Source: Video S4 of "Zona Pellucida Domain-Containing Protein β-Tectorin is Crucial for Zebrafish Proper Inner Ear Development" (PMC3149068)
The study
The authors cloned zebrafish β-tectorin, a zona pellucida domain protein known from the mammalian and avian inner ear. They injected antisense morpholinos (MO) into 1- to 2-cell embryos to block its production, then examined the ear and swimming behaviour.

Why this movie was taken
It is part of the touch tests on 5 days post-fertilization (dpf) larvae. One β-tectorin MO-injected larva, from a group the authors sorted by otolith appearance, is touched on the head with a glass tube at least 5 times. A control MO-injected larva was filmed in the same kind of test in another video. Single panel, bright field, no fluorescent marker, filmed on an Olympus IX70-FLA inverted microscope with a Sony DCR-PC120 digital video camera. The printed label reads "Beta tectorin MO 5 dpf". The head is at the right; the thin object entering from the right is presumably the glass tube. No clock or scale bar is visible; frame interval and scale are not stated.

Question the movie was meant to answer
How, if at all, does this larva react when its head is touched?

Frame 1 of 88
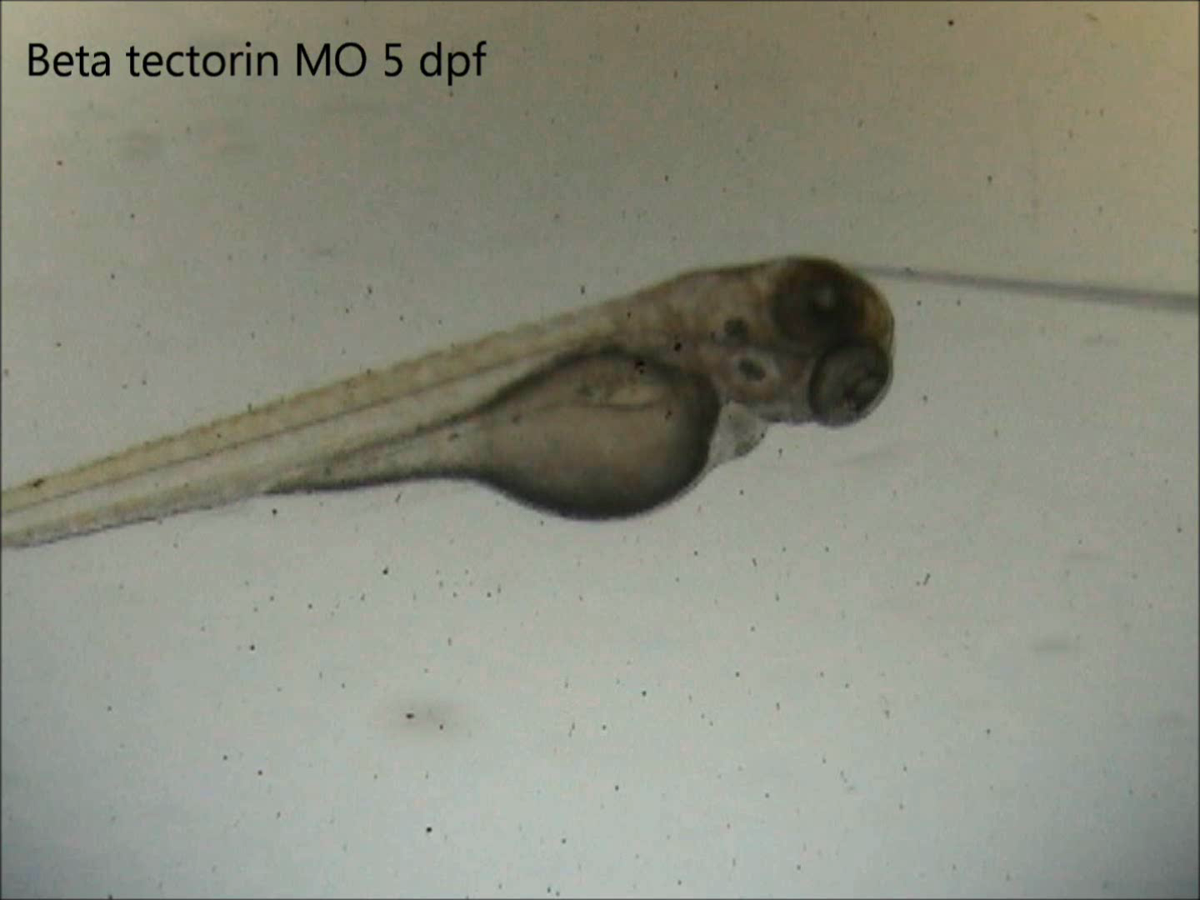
The system is the touch-escape circuit of a 5 dpf zebrafish larva, together with the inner ear that helps the animal keep its balance. In normal larvae, trigeminal sensory endings in the head skin detect touch and excite hindbrain reticulospinal neurons, including the Mauthner cells. These drive spinal motor neurons and trunk muscle on one side, bending the body sharply away before swimming begins. The ear feeds the same hindbrain: otoliths load hair-cell bundles and report gravity and acceleration, and β-tectorin is probably part of the extracellular matrix coupling the two. Because touch can enter through the skin, the test asks whether a larva with reduced β-tectorin still launches an escape and how well it controls it.

At the moment the larva is quiet, its trunk straight and showing no bend. It lies tilted enough to show both eyes, with a dark body behind each, probably otolith material in the ear; otolith number is not resolvable. Tilt could reflect poor balance, but also simply how it settled. The yolk is still large for 5 dpf and no inflated swim bladder is evident, suggesting delayed development that could itself affect posture and swimming. The probe reaches the front of the head, though one still cannot establish contact.

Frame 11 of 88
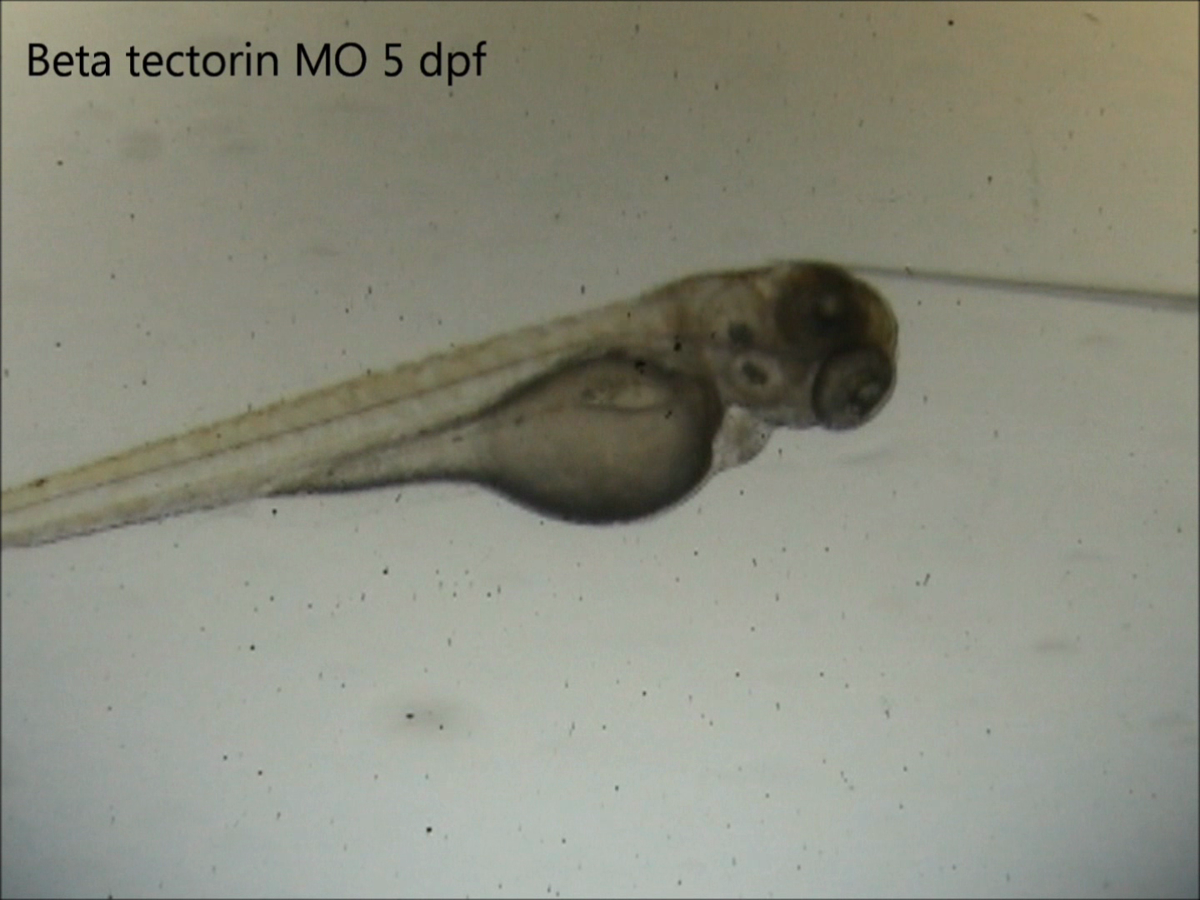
The larva is not launching an escape: its trunk muscles produce no visible bend as the probe lifts clear of the head, returns and presses. The head dips twice in step with the tube, by about a twentieth of an eye's width each time; it partly rises between the two dips, and the front of the yolk follows by less. By the end the whole larva has also edged slightly snoutward, with the trunk still straight. This brief, graded yielding looks like a passive push, and it makes real contact much more likely than the first frame could show. In normal larvae, a head touch triggers a full body bend within tens of milliseconds, followed by swimming. Video could miss the bend itself, but a swim would have left the larva somewhere else.

The silence does not locate the fault. The touch may have been too gentle for the trigeminal endings, or the hindbrain, spinal or muscle stages may be failing. An otolith defect alone would not easily explain it, because skin touch can bypass the ear; poor general health or delayed development remains possible.

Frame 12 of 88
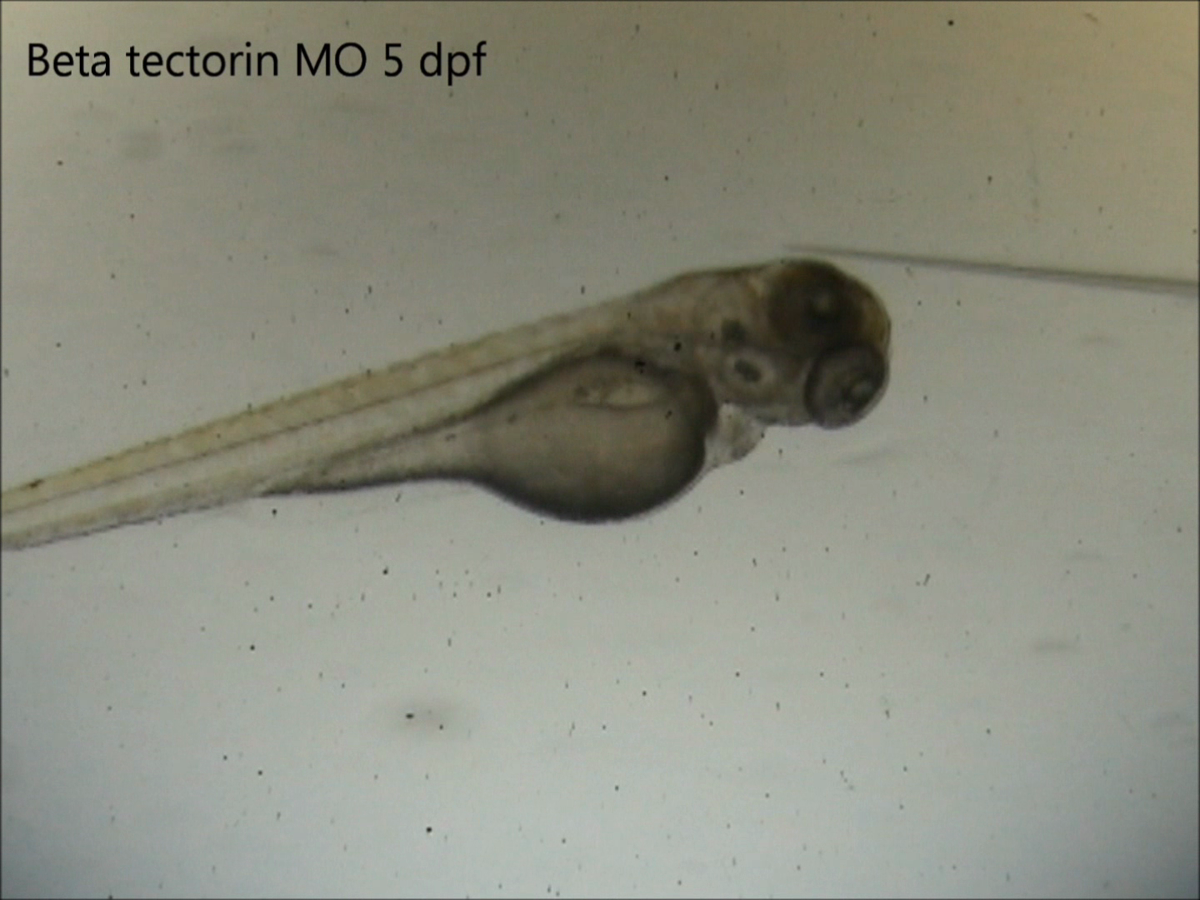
The larva still mounts no visible escape. As the tube lifts clear of the head, the head and yolk are displaced slightly tailward while the trunk stays straight. An active escape would need muscle on one side to shorten and curve the body, so this small, unbent displacement is more likely a push, drag by the tube or water movement. It fits the passive shift seen earlier and gives no evidence of motor output. A very brief bend between frames cannot be excluded, but no swim followed.

The dark masses in the ear region move with the head, so this frame says nothing new about whether the otoliths can sense acceleration. The clear, bulging heart region between head and yolk may be mildly swollen. If so, it would join the large yolk as a sign of poor general health, which could weaken touch responses independently of β-tectorin's role in the ear.

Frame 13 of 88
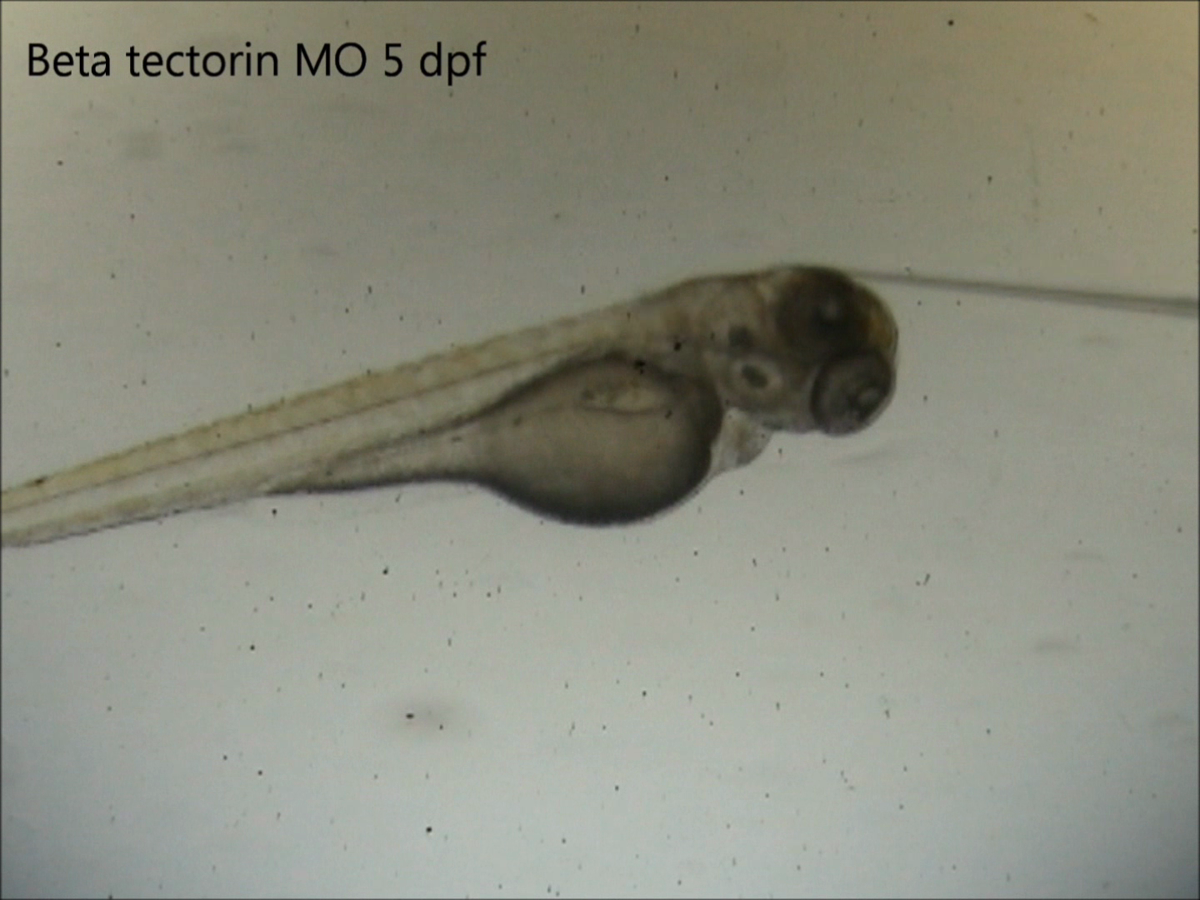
The larva's escape circuit still produces no visible motor output, even though the tube now lies against the top of the head beside the upper eye. The head dips away from the tube by somewhat less than a tenth of an eye's width, the front of the yolk by about half as much, and the rear of the yolk not at all, so the front of the body tilts like a lever. At the same time the whole larva slides a little snoutward, the far trunk included, with no C-shaped bend. That pattern suggests the body is yielding to pressure while undoing its earlier tailward displacement. A weak active turn is less likely, because one-sided muscle shortening should curve the trunk.

Head and tube moving together strengthens the case for real contact, so a complete miss is a poorer explanation for the silence. Whether the trigeminal endings fired remains unknown: the failure could be sensory, central or muscular, or reflect poor health. The ear masses simply travel with the head and do not help separate these possibilities.

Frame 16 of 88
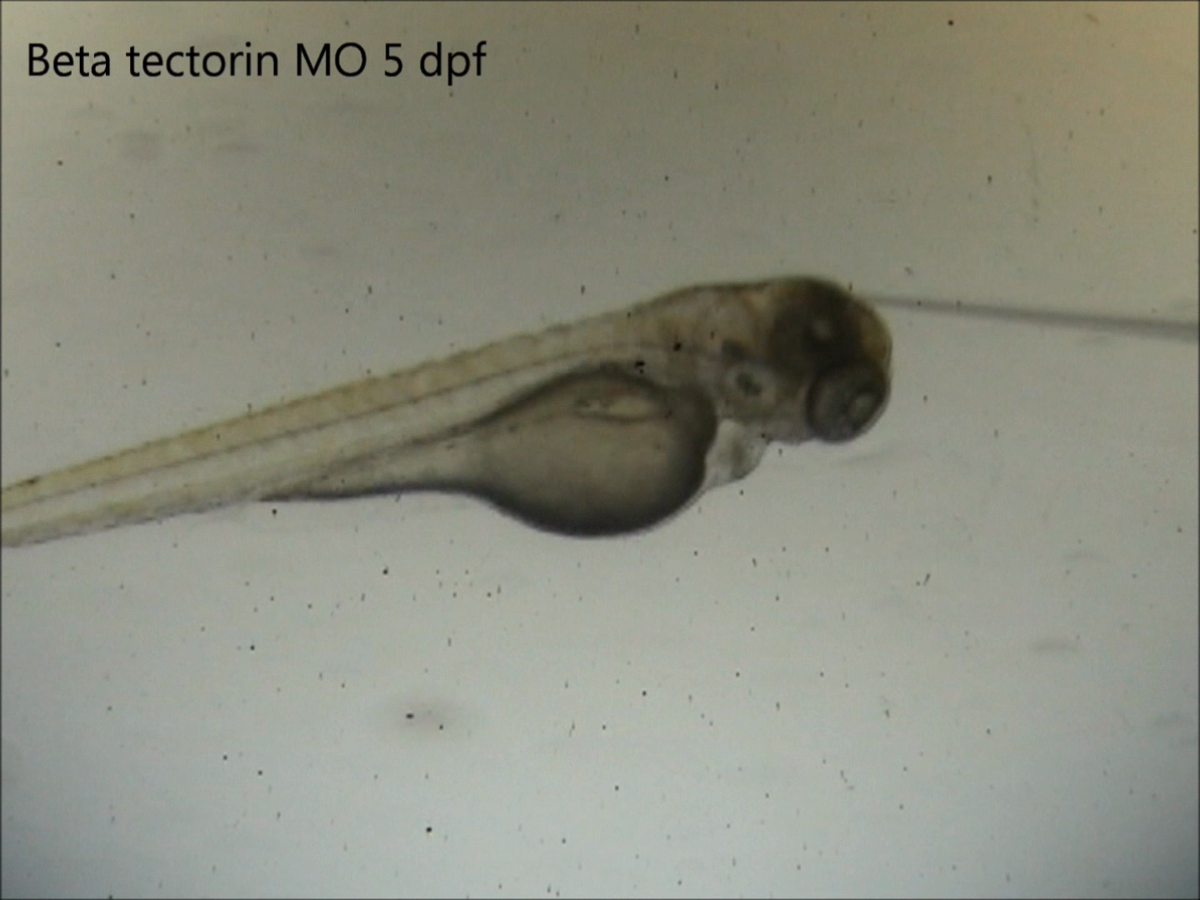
The larva's trunk motor system stays silent while the tube presses on its head. The head and yolk sink away from the tube, almost all of it in the last frame of the interval, as the tube slides from the top of the head toward its front. The head drops by about an eighth of an eye's width, the yolk by progressively less toward its rear, and the whole larva slips tailward, the far trunk included. The trunk shows no clear bend, so the front of the body seems to pivot passively about a point behind the yolk while the animal is pushed back along its length. The movement follows the tube's course and stops short of any bend, unlike an escape, in which muscle on one side contracts abruptly.

This repeated displacement makes a missed touch still less likely, but cannot show whether trigeminal endings fired or the block lies further along the circuit. The larva also keeps both eyes in view, with no righting roll. That says little about the otoliths: the head moves within the plane of view, probably roughly horizontal, so gravity's direction relative to the ear should barely change.

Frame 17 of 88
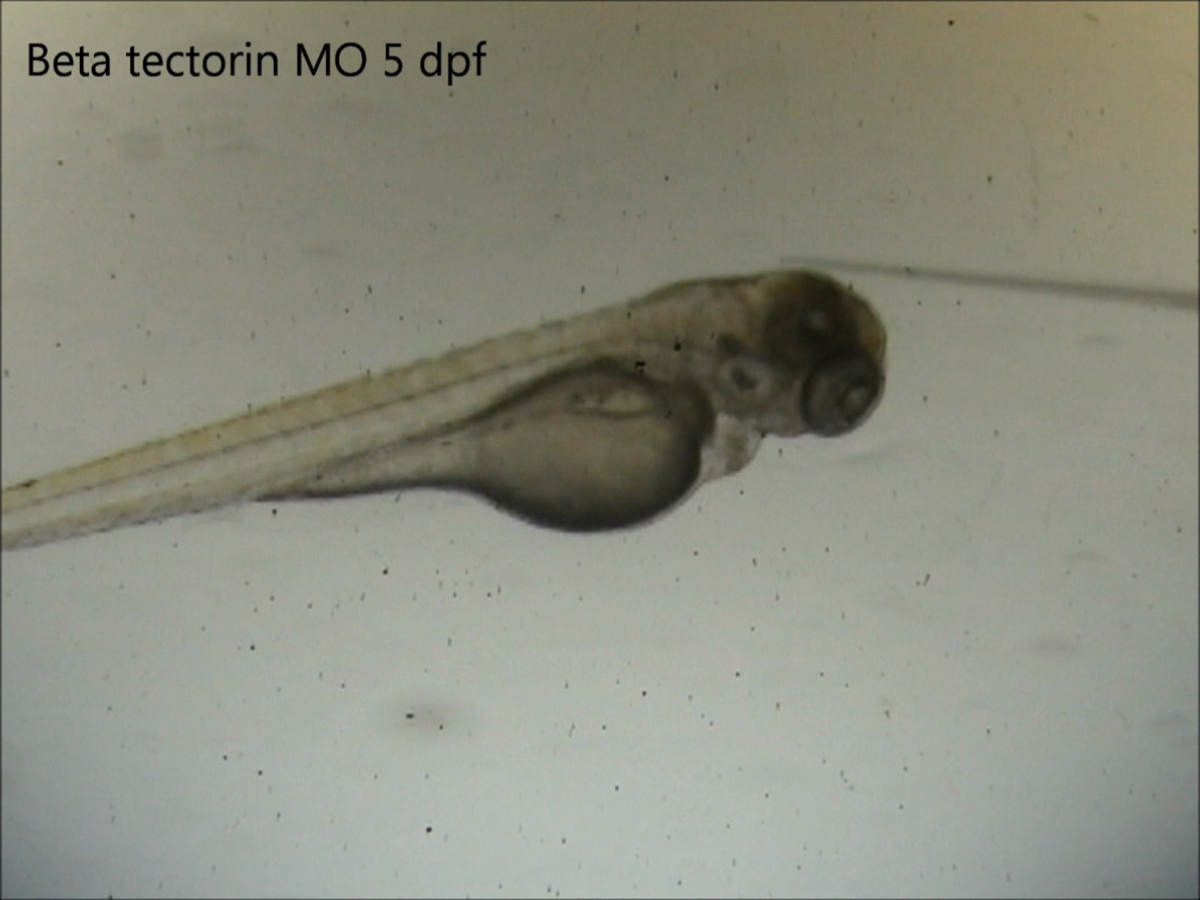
The larva's body recovers passively as the load on its head eases, and its escape circuit still gives no visible output. The tube moves up from the front of the head to lie along its top edge. The head and front of the yolk rise with it, undoing about half of the earlier sinking, and the whole larva slips a little further tailward, the far trunk included, without visible bending. The rise goes toward the tube, whereas an escape bend normally turns the head away from a touch.

The rise is probably the body swinging back as the load comes off, helped by elasticity in the notochord and surrounding trunk tissue or by the tube drawing the skin with it; the tailward slip may be drag from the tube or water. A weak muscle contraction cannot be ruled out, but nothing here requires one. The recovery therefore supports the passive-pivot reading without showing whether the skin's sensory endings fired or where along the touch pathway the response is lost.

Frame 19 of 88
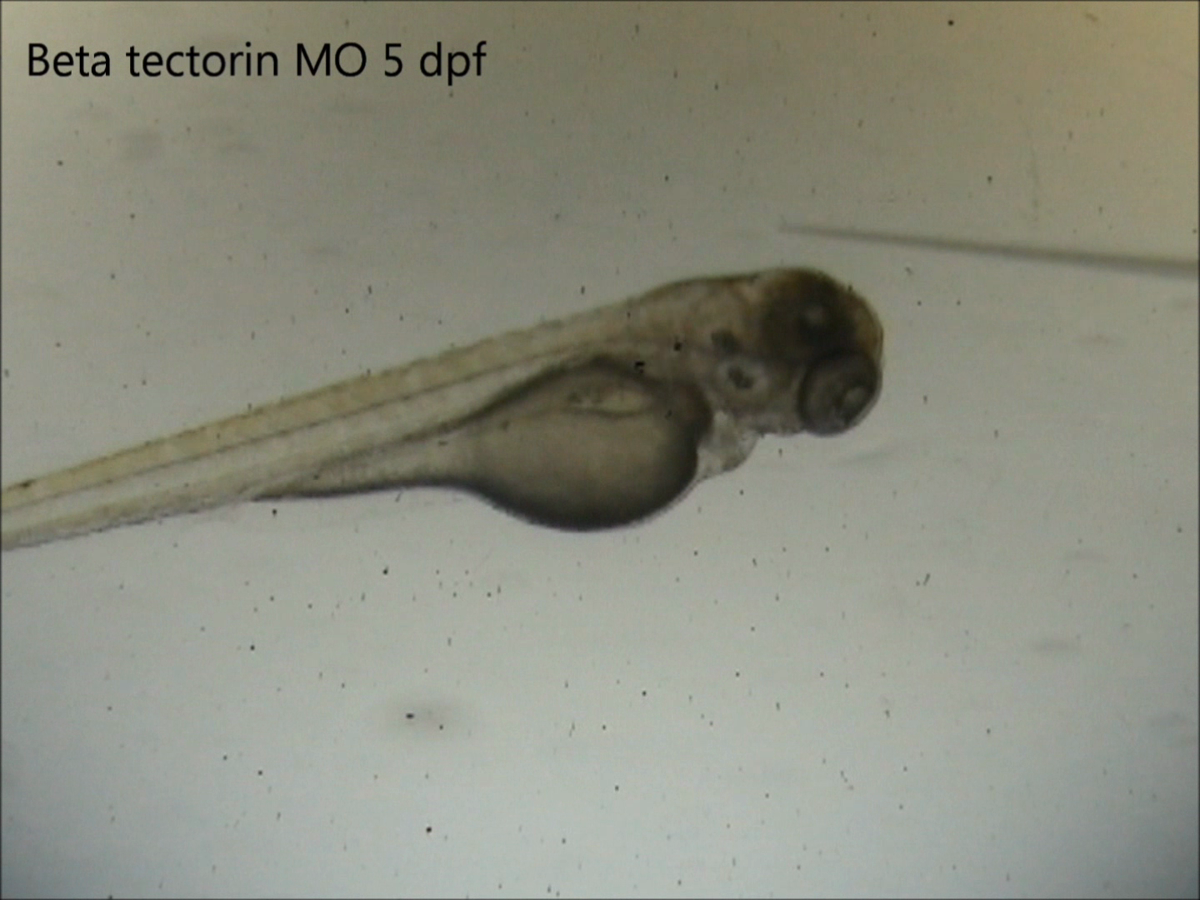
The larva's touch-escape circuit stays silent after the stimulus ends: as the tube lifts away from the head, the trunk muscles produce neither a bend nor a delayed swim. The head sways snoutward as the tube leaves, then slips back to end a little tailward of where it began, and the far trunk slides with it by a similar amount while staying straight. The whole animal is therefore shifting along its length rather than flexing, which fits drag from the withdrawing tube or water; a brief muscle twitch is less likely without any curvature. The head rises very little once the tube has clearly separated, so the recoil described earlier was probably mostly complete.

The clear ear vesicle near the lower eye holds a dark, two-lobed mass that moves with the head. It looks like two otoliths that touch or are fused, though one misshapen otolith, or two overlapping in this oblique view, could look the same. The silence now covers release as well as contact, but still does not show which step fails.

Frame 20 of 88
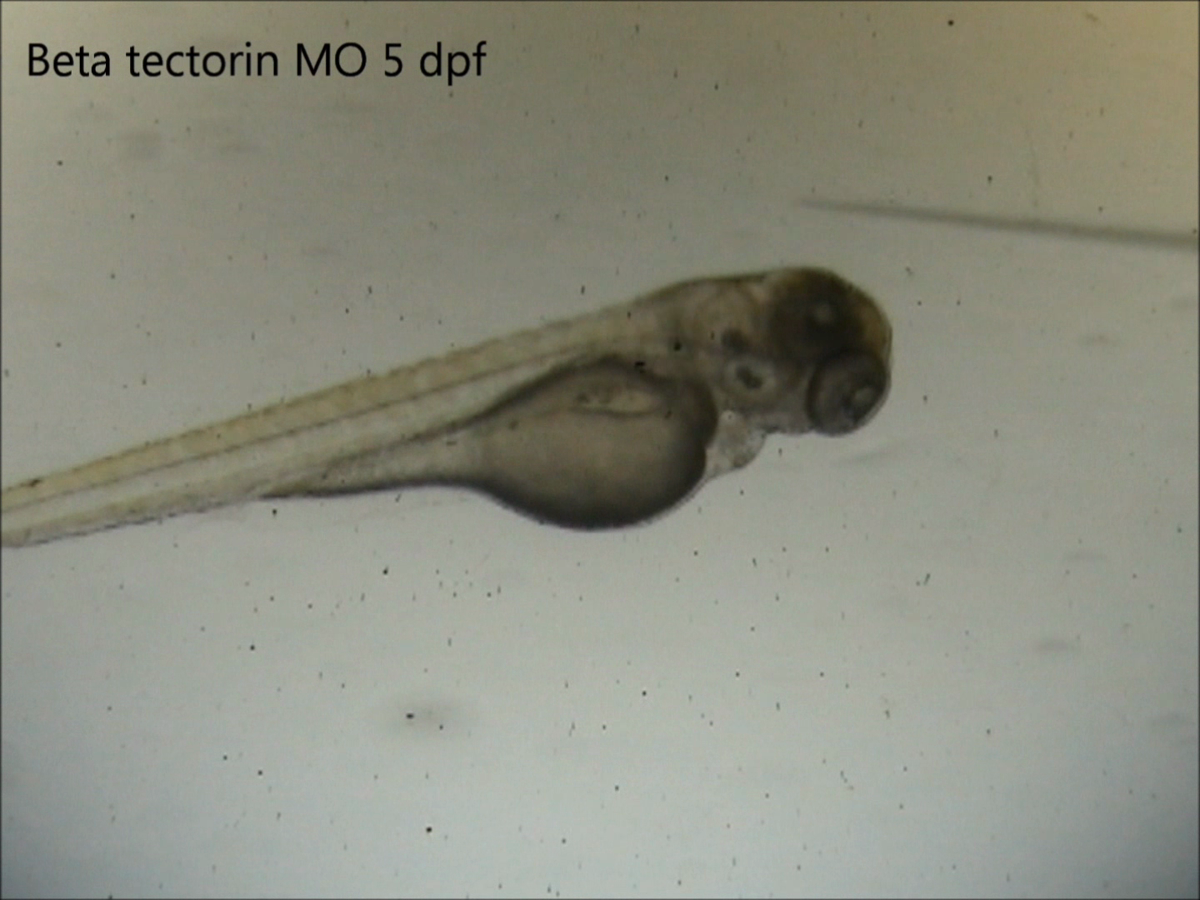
The larva still produces no escape with the tube clear of its head: the trunk stays straight, and no tail beat or swim carries it away. The whole animal slips snoutward again as the tube withdraws, by about a tenth of an eye's width, reversing the tailward slip just seen. Head, heart region, yolk and far trunk all move by nearly the same amount, so the body is sliding lengthwise as one piece rather than stretching or tipping. This to-and-fro looks like a passive body being rocked, perhaps by displaced water. A faint muscle twitch is possible, but no curvature supports it.

A slide of this kind leaves the head's tilt unchanged and gives the otoliths at most a brief lengthwise acceleration. No righting movement follows, but none would be expected, so the larva's sense of balance remains untested.

